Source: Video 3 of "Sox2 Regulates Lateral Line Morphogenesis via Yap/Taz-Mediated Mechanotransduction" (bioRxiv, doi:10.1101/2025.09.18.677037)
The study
The authors use mutants, heat-shock overexpression, drugs and imaging in zebrafish embryos to study the posterior lateral line primordium, a migrating group of cells that deposits sensory organs (neuromasts) along the trunk. They also examine the mechanics of its cell-cell junctions.

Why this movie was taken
It illustrates the laser microdissection assay at junctions in the primordium of a living embryo at 30 hours post-fertilization. According to the methods, a horizontal membrane at the centre of the primordium was targeted with a multiphoton laser at full power while the membranes were imaged. The single channel, labelled cldnB:lynGFP, marks the cell membranes and appears dark on a light background. No mutation or drug is named for this movie; it is probably an untreated embryo. The caption calls each frame "an individual z-stack". No clock is printed; the text equates 6 imaging cycles with 27 s (about 4.5 s each), but the file repeats frames, so its frame interval is uncertain. Scale bar 5 µm.

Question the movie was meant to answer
What happens to a cell junction, and to the membranes around it, when it is targeted with a laser?

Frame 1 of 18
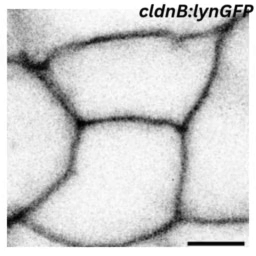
The lateral line primordium is a cohesive epithelial group that migrates along the trunk while its cells stay joined by cadherin-based junctions. In epithelia generally, actomyosin beneath these junctions pulls along them, adhesion passes the pull between neighbours, and cell pressure and cortical elasticity balance it at the vertices where three cells meet. Cutting one junction tests that balance: if it carried tension, its two vertices should spring apart, quickly at first and then more slowly as the viscous surroundings resist. Fast recoil would indicate high tension relative to drag; little movement would suggest low tension or an incomplete cut.

Here the tissue appears to be at its pre-cut baseline. Two neighbouring cells share a continuous junction about 9 µm long, presumably the target, and a flanking cell meets each end at an intact vertex. The flanking cells' borders bend inward at both vertices, as expected if the shared junction pulls on them, although packing geometry could give the same shape. The junction also bows gently toward one cell, perhaps from a slight pressure difference. LynGFP is a lipid-anchored membrane reporter, so it shows where membranes lie, not how much myosin or cadherin they hold; the denser signal at vertices probably reflects several membranes converging.

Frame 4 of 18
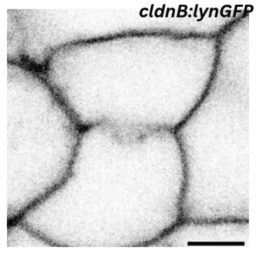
The targeted junction has been disrupted, yet its two vertices have not sprung apart. Along the middle of the contact, the crisp lynGFP line has given way to a faint, ragged band that sags about 1–1.5 µm into the cell below. Roughly three quarters of the reporter signal is still there, spread over a wider band. Bleaching alone would dim the line in place, so the displaced, diffuse material suggests damaged membrane, perhaps fragments or a sheet tilted out of the focal plane. Short stubs remain at both vertices, so adhesion to the flanking cells appears to hold.

The vertices have instead moved slightly closer, from about 9.2 to 8.5 µm, mainly because the right one shifted inward, and the flanking cell there now forms a sharper wedge with more strongly bowed borders. This is opposite to simple tension release, although an outward recoil lasting less than the interval between images would be missed. Residual cortex may still bridge the gap, flanking cells may push in, or the wounded cortex may already be contracting; a small focal shift could also contribute. The surrounding borders stay continuous, so visible membrane damage is confined to the target.

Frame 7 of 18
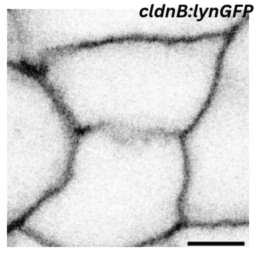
The two vertices have moved apart again, from about 8.5 to 9.2 µm, but this only restores the pre-cut length, so the injured junction still shows no net opening. Most of the widening comes from the right vertex; the left one keeps its stub and barely shifts relative to its neighbours. The surrounding borders spread along the same axis by only about 2%, enough for roughly a quarter of the widening, so most of it is local to the cut and could be delayed tension release.

The cut is not the only thing moving, however. The upper cell's far right corner slides outward by about 0.8 µm, the border linking it to the cut vertex straightens, and the cell's outline encloses about 6% more area. The primordium normally migrates at about 0.8 µm per minute (PMC7688310), so migration is too slow to explain such a step if images are seconds apart. A changed focal plane or swelling of the wounded cell could.

The reversal weakens my earlier suggestion that the wounded cortex was contracting.

Along the contact, the sagging lynGFP clumps have faded into a smoother, still diffuse band. Debris has probably dispersed, or tilted membrane has settled, but no crisp junction has re-formed.

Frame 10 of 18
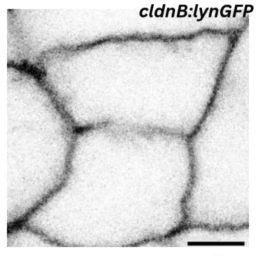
The cut junction now shows a net opening: its vertices are about 10 µm apart, up from 9.2 µm and roughly 0.8 µm beyond the pre-cut length. This is the first spacing that exceeds the intact junction, so any recoil looks delayed or masked rather than absent.

The right vertex makes most of the move, about 0.6 µm, while the left shifts only 0.1–0.2 µm. The right vertex does not move alone, though: the upper cell's far right corner shifts about 0.5 µm the same way and the lower cell's about 0.3 µm. Part of the opening is therefore a stretch or displacement of the whole right flank, and the spreading of the surrounding borders accounts for about a third of it. The remaining half micron is local to the cut and fits tension release. The border above the right vertex straightens, as expected if the cut junction no longer pulls it inward, although the outward-moving corner would also straighten it; the border below keeps a similar bow. The upper cell's outline continues to enlarge, by another 6%, so swelling or a change of focal level could be adding to the movement.

The remaining lynGFP band lies straighter between the vertices, probably residual membrane drawn out as they separate. It stays faint, with no sign of a rebuilt junction.

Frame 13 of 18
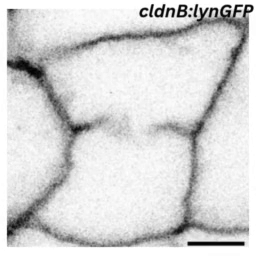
The last clear lynGFP bridge across the cut junction has parted, and its vertices have spread a little further, from about 10.0 to 10.7 µm. The right vertex moves about 0.4 µm outward and the left about 0.2 µm. This fits continued tension release after a residual link is lost, perhaps slowed by drag, but the opening is no faster than in the previous interval, so the visible bridge was probably not what held the vertices together. Membrane near the right vertex has gathered into a denser, gently arched stub, probably by retraction or folding, and a gap of about 1.5 µm separates it from the diffuse membrane on the left. A tilt out of focus could exaggerate that gap.

Both stubs remain attached and the flanking borders stay continuous, so the cut cells still hold their neighbours. As the right vertex moves outward, the border below it straightens. However, the upper cell's far right corner moves further, by nearly 1 µm, and its outline enlarges by another 8%, while the lower cell's far border comes back into view. Stretching of the surrounding borders could explain about half of the new opening, so tissue deformation or a focal change contributes and the rest is the most that can be assigned to recoil here.

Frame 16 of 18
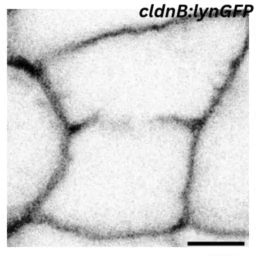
The cut junction keeps opening, with its vertices now about 11.4 µm apart, up from 10.7 µm and roughly 2.2 µm beyond the pre-cut length. Both vertices move outward by a similar amount, about 0.3 µm, consistent with slow, drag-limited tension release. However, the right vertex also shifts 0.5–0.8 µm toward the upper cell, perpendicular to the cut. The upper cell's top border and the lower cell's far border both shift the same way, and the upper cell's far right corner leaves the field, so tissue deformation or a focal change probably adds to the opening; general stretching could supply a little over a third of it.

The right stub lengthens as its vertex withdraws, while its free tip stays nearly in place. This weakens my earlier idea that the stub was retracting; folded or tilted membrane may instead be drawn out. The diffuse membrane left of the gap fades further, so the gap persists without resealing. LynGFP thickens where the membranes splay at the right vertex, and a small spur appears on the border above, perhaps a fold or a membrane protrusion. The flanking borders remain continuous.

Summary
The lateral line primordium is a migrating epithelium whose cells pull on one another through adhesive junctions. In epithelia generally, actomyosin tension along a junction is balanced at its vertices by neighbouring junctions, cell pressure and drag, so cutting one junction exposes the imbalance.

Here the intact junction spanned about 9.2 µm (frame 1). By frame 4 its lynGFP line was disrupted and sagging, and the vertices had drawn in to about 8.5 µm. They returned to about 9.2 µm by frame 7, then spread to about 10 µm (frame 10), 10.7 µm (frame 13) and 11.4 µm (frame 16). The residual bridge had parted by frame 13 and had not resealed by frame 16, while short stubs and continuous flanking borders kept the cut cells attached to their neighbours. Meanwhile the upper cell's outline enlarged steadily, by at least 30%, and the surrounding borders stretched along the cut axis.

The file holds six different images, each shown three times. At the stated cycle of about 4.5 s, frame 16 falls roughly 22 s after frame 1; this timing is an inference.

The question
The targeted junction loses its continuous membrane, its vertices first approach and then separate to about 2.2 µm beyond baseline, and the surrounding membranes deform without breaking. The movie shows this outcome clearly (frames 1, 4, 10, 13 and 16), but answers the mechanical question only partly. From frame 4 the vertices separate by 2.9 µm; general stretching of the surrounding borders could supply about 1 µm, leaving about 1.8 µm local to the cut. That remainder fits release of junctional tension, and in frog epithelium control junctions recoil 2.7 µm in 18 s (PMC6424563). Against baseline, however, only about 1 µm is local, and the opening came in fairly even steps rather than a clear fast-then-slow recoil. Migration at about 0.8 µm per minute (PMC7688310) is too slow to explain it, but a focal change or swelling is not excluded. One junction without an uncut control cannot give a tension value.

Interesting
1. Opening was delayed and followed brief shortening (frames 4–10). A residual cortical link may have held the vertices until it yielded, but opening did not speed up when the visible membrane bridge parted (frames 10–13), so that bridge was probably not the restraint. Confidence is low, because focus could explain the shortening. Faster volumetric imaging with labelled myosin and actin, with and without a ROCK inhibitor, would test this.

2. The right vertex moved further than the left overall, but the upper cell's right border and corner moved with it. Once general tissue movement is allowed for, the two vertices separate about equally after frame 4, by roughly 0.8–1 µm each. The imbalance therefore probably reflects movement of the right flank rather than a stronger pull on that vertex. Confidence is moderate, because the reference borders are themselves attached to the cut vertices. Cuts at many junctions, compared with uncut junctions in the same field, would test it.

3. The lynGFP gap persisted, yet neither cut cell visibly collapsed, and the upper cell's outline grew (frames 4–16). Its membrane may have been holed so that the wounded cell swelled, or the cell may have shifted through the focal plane; the fading of its upper left border favours some focal change. The two cells might also be transiently joined. Confidence is low. Volumetric imaging would separate swelling from a focal shift, photoconverting a cytoplasmic dye in one cell would reveal mixing, and longer imaging with labelled cadherin would show whether the junction is rebuilt.

